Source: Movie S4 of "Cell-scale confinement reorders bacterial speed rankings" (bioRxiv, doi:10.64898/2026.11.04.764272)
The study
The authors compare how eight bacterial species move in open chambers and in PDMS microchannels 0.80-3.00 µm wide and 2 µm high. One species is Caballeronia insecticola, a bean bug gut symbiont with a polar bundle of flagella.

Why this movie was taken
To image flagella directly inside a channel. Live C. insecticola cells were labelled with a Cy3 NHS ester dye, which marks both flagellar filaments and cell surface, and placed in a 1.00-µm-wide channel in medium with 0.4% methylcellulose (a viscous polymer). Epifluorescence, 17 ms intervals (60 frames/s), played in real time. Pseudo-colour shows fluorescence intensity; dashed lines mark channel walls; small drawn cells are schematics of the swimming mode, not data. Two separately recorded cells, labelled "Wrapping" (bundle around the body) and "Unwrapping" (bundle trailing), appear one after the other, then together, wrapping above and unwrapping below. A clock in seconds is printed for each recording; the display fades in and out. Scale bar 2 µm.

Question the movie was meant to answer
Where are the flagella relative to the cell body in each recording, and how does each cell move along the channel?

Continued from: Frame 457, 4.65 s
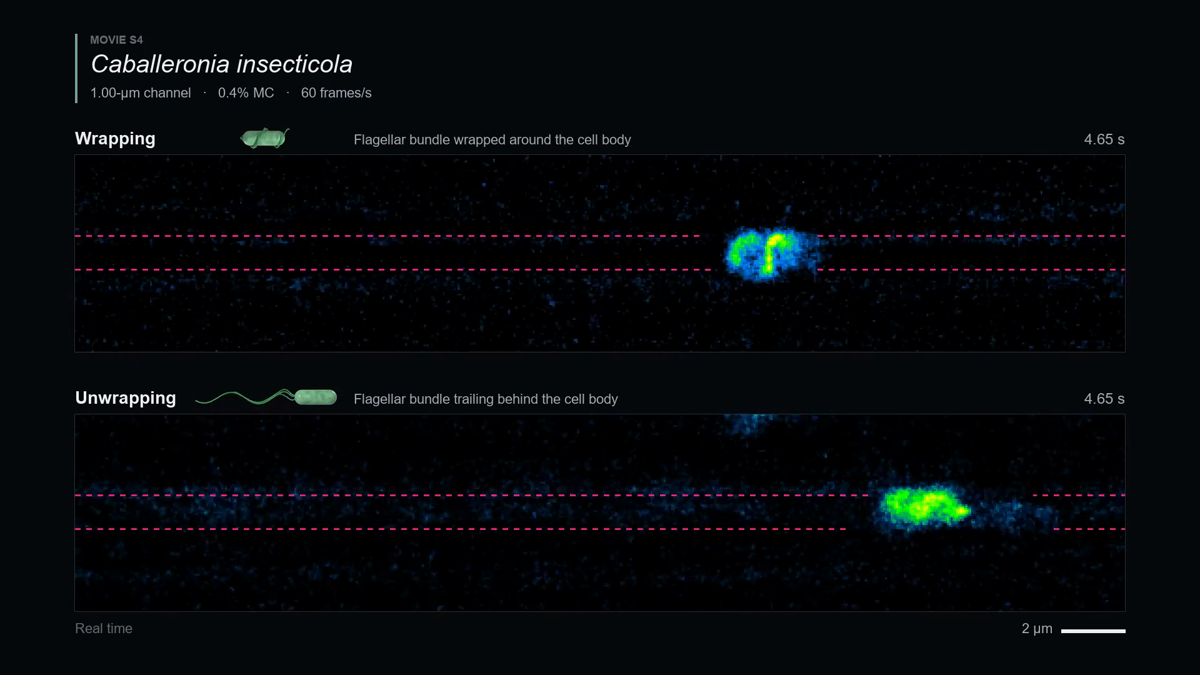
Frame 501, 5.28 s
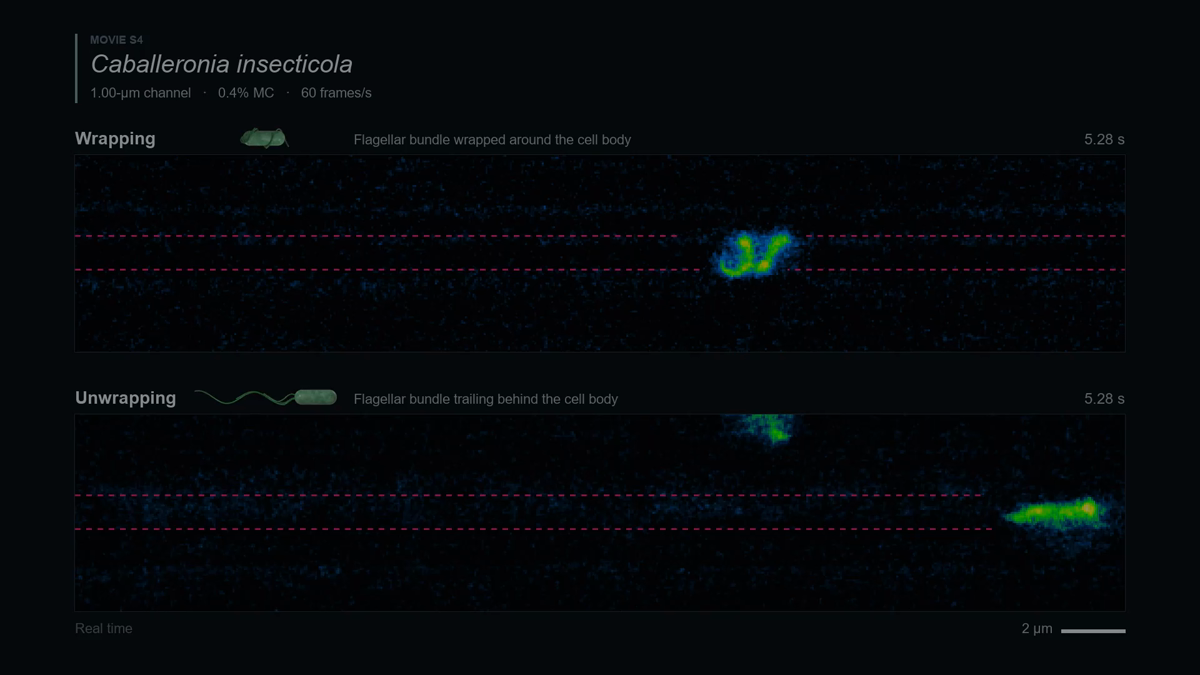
Each cell ends the replay still moving in its own mode: in 0.63 s the unwrapped cell pushes itself about 3.8 µm, near 6 µm/s, while the wrapped cell advances about 0.4 µm the other way. Both then stand still only because the last image is held and faded.

The unwrapped cell's Cy3-marked bundle is a bent wave at 5.27 s but a nearly straight, tapered streak at 5.28 s, one exposure later. Such a change within 17 ms fits a rotor turning at perhaps tens of hertz, with blur or focus hiding part of the helix. While this cell swims fast, whole turns could therefore pass between views, and its rotation rate cannot be counted. The wrapped coil is different: its sharp turns shift only a little from one exposure to the next, and it completes one last rotation between about 4.63 and 5.20 s. Its one and a half to three turns per second are therefore probably a true count of coil turning as seen from outside, with the body's counter-rotation included.

The dim patch beside the bundle at 5.28 s lies where its trough was one exposure earlier, so it is probably blurred flagella rather than a tilted body.

The bundle stays around one body and behind the other, with the trailing arrangement about sixfold faster, in one cell each.

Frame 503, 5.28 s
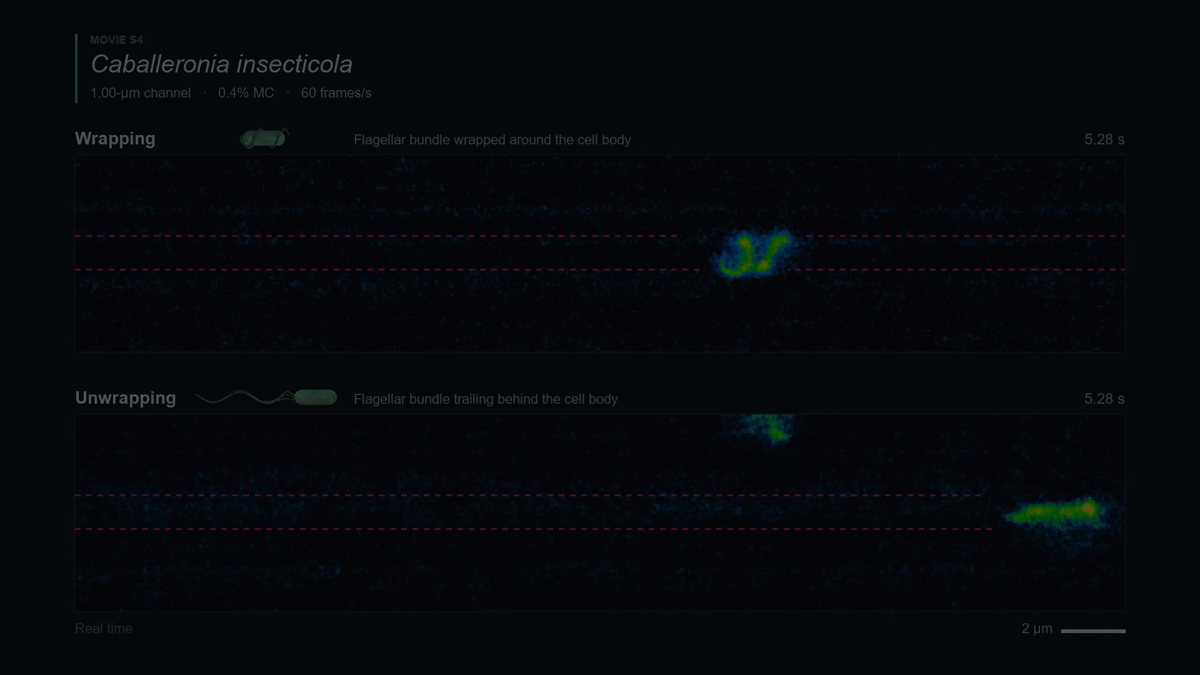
Neither cell does anything new: both clocks hold at 5.28 s, and the two oblique turns around the wrapped body and the tapered bundle of the unwrapped cell keep their shape and place as the display fades. The dimming is not Cy3 bleaching or loss of flagella, and the stillness says nothing about the motors.

The cells leave a clear answer on arrangement: one carries its bundle coiled within the body's length and advances about 5 µm, while the other pushes from behind and covers about 30 µm in the same time. Neither is seen to switch modes or reverse. The trailing bundle works well in this straight channel, so this pair shows no speed benefit of wrapping. Published work nevertheless finds that *C. insecticola* wraps more often in 1-µm passages than in open chambers, and its fluid model predicts that wrapping keeps speed up where the gap is very thin (PMC12820085). Any benefit may therefore depend on a tighter fit than here, or lie in something else, such as freeing a stuck cell. This movie tests neither, and one cell per mode cannot separate bundle position from individual differences.

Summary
*Caballeronia insecticola* swims by rotating a bundle of flagella anchored at one pole. The bundle can wind around the body, working somewhat like a screw thread, or trail behind it as a propeller. Each arrangement is shown here by one cell.

From 0.00 to 5.28 s the wrapped cell keeps its Cy3-marked bundle coiled within its roughly 3-µm length. New turns appear at the leading pole and travel to the rear about 1.7 times a second, always with the same tilt, as expected of a rotating helix that pushes the cell forward. The cell advances about 5 µm, near 1 µm/s, fastest at nearly 2 µm/s around 2.1–2.5 s and slowest at about 0.5 µm/s around 3.3–3.6 s.

Over the same span on its own clock, the unwrapped cell pushes a dim body ahead of a bright bundle 2–3 µm long. It covers about 30 µm at an uneven pace, averaging nearly 6 µm/s, and its body has mostly left the field by 5.28 s. Neither cell visibly reverses or switches mode. The paired section replays the same recordings, and the fades are editing.

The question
The movie answers clearly where the bundle sits. At 0.00 and 2.32 s, oblique Cy3 turns cross the wrapped cell's body; at 2.32 s, the other cell's bundle lies behind a dimmer body. Only the last unwrapped frame is ambiguous, because the body is largely out of view.

It answers partly how each cell moves. Comparing 0.00, 2.32 and 5.28 s shows one-way but uneven travel in both, five- to sixfold faster with the trailing bundle. The wrapped coil's rearward wave can be followed turn by turn; the trailing bundle also rotates, but mostly too fast to count. Handedness is unresolved. The wrapped cell's anchoring pole is not seen, though published wrapped cells enter the gut passage with their motors in front (PMC12820085). One cell per mode cannot show that bundle position causes the speed difference. In a companion recording of unlabelled cells in a channel of the same width, speeds vary widely between cells and many reverse within seconds, so these two clips need not be typical.

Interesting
1. The wrapped coil gains about 0.56 µm per turn on average, with turns about 1.2 µm apart, but the gain varies: about 1 µm for the rotation around 1.7–2.4 s, when a turn stays almost fixed in the channel, and 0.4–0.6 µm for the others. Speed thus seems to depend on both turning rate and slip. Confidence is moderate, because body roll is mixed into the apparent rate. High-speed imaging of filaments and body roll, across several methylcellulose concentrations, would test it.

2. The unwrapped cell's pace falls to 1–3 µm/s near 1.2, 2.6 and 4.4 s. The unevenness is fairly certain. In the dip at 2.5–2.7 s the bundle is sharp and hardly changes shape, so its rotation probably slows; why is unknown. Slow body roll or changing wall contact could raise the load. Tracking many cells across channel widths, with roll marked by an off-axis dye spot, would separate these.

3. The unwrapped cell's bundle and body swing toward opposite walls, as at 0.32 and 2.32 s, with a clear kink between them. The wrapped cell shows only a smaller lean of its leading end in most coil turns. A flexible hook region may permit the swinging, and wrapping may limit it. Confidence is moderate for the contrast, low for the cause. Stiffened-hook mutants, or one cell filmed through a mode switch, would test this.

